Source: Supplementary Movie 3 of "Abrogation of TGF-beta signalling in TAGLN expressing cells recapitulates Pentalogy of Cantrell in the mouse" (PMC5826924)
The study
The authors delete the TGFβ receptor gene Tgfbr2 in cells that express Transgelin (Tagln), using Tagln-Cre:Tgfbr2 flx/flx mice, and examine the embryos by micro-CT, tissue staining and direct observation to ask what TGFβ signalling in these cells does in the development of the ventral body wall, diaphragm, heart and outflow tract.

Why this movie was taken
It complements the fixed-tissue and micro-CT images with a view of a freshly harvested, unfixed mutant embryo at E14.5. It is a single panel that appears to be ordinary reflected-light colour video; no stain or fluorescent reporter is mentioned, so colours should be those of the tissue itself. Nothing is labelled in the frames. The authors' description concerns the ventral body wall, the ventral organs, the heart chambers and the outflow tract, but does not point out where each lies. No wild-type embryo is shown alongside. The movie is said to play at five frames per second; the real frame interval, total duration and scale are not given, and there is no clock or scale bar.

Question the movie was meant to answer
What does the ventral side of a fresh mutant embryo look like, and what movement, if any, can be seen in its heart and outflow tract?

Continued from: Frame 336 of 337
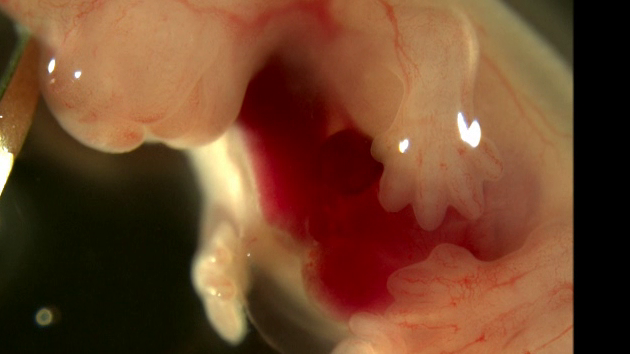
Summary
This E14.5 mutant embryo has a coordinated heartbeat in organs that lie outside an unclosed ventral wall. Haemoglobin reports chamber volume. The blood-rich sliver beside the far forelimb is probably an atrium, the lower lobe probably a ventricle, and a pool just headward of the lobe probably the base of the outflow tract.

The presumed atrium empties four times: within the first few frames, then completely by about frames 118, 213 and 323. It begins refilling near frames 24, 138 and 228, before each ventricular contraction. The ventricle starts to shrink and pale just after frame 40 and near frames 153 and 253, losing 54–59% of its visible blood-filled area each time. It stays drawn in, then refills from about frames 80, 190 and 290, more slowly than it emptied. The headward pool deepens at each contraction and pales as the ventricle refills. Each contraction follows atrial emptying, which fits conduction from atrium to ventricle, although no electrical activity is recorded. Cycles last roughly 95–110 frames. Each captured image is held for five frames, so event times are good to about five frames, and no heart rate follows because the real interval is unknown. The movie ends with the ventricle full and the atrium empty.

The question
The movie answers much of this. The ventral organs are visible between the forelimbs without a muscular wall (frame 1 onward), and a translucent curved edge beside the far forelimb is probably a thin covering membrane. In other embryos of this genotype a thin sac covers the midline (PMC5612253), so handling damage is unlikely to explain the defect. The heart clearly moves: compare the contracted ventricle at frame 172 with the full one at frame 247, and the filled atrium at frame 247 with the emptied one at frame 336.

Outflow movement is seen indirectly. The pool headward of the ventricle is dark at frames 70, 180 and 280 and pale at frames 36, 148 and 248, opposite to the ventricle, while the mass nearer the snout does not change. This fits ejection into a broad, probably dilated outflow tract; the same genotype has aneurysmal change of the aortic arch (PMC5612253). At the end of contraction, two residual pools with a paler band between them suggest two ventricular cavities. The names are my inference, no moving blood is resolved, and displaced tissue could contribute. Division of the outflow tract cannot be judged. Without a wild-type embryo, none of the rhythm can be attributed to Tgfbr2 loss from this movie alone.

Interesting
First, atrial emptying is irregular (about 95, then 110 frames apart), yet the ventricle follows about 35–40 frames later, roughly a third of a cycle. If the five images per second were real time, the beat would be about 15 per minute, against about 216 measured at E14.5 in utero (PMC3903591); that would mean a failing or cooled heart, but playback speed may not be real. I am fairly sure of the sequence, unsure of the cause. Timed imaging and optical mapping of warmed mutant and littermate hearts would test it.

Second, the dark rounded lobe near the digits changes width by about a tenth. It is widest when the presumed atrium is empty, narrows as that atrium refills, and never pales. It could be a thin-walled chamber distended by displaced blood, a poorly emptying opposite atrium, or a vessel turning in view. Confidence in the movement is moderate, in its identity low; sectioning or micro-CT of this embryo would decide.

Third, the ventricle keeps blood at the end of contraction (frame 172), and the atrium swells as the ventricle shortens. This could reflect weak ejection or valve leakage, or simply blood behind and uncovering. Confidence is low; Doppler ultrasound of mutants and controls in utero would test it.

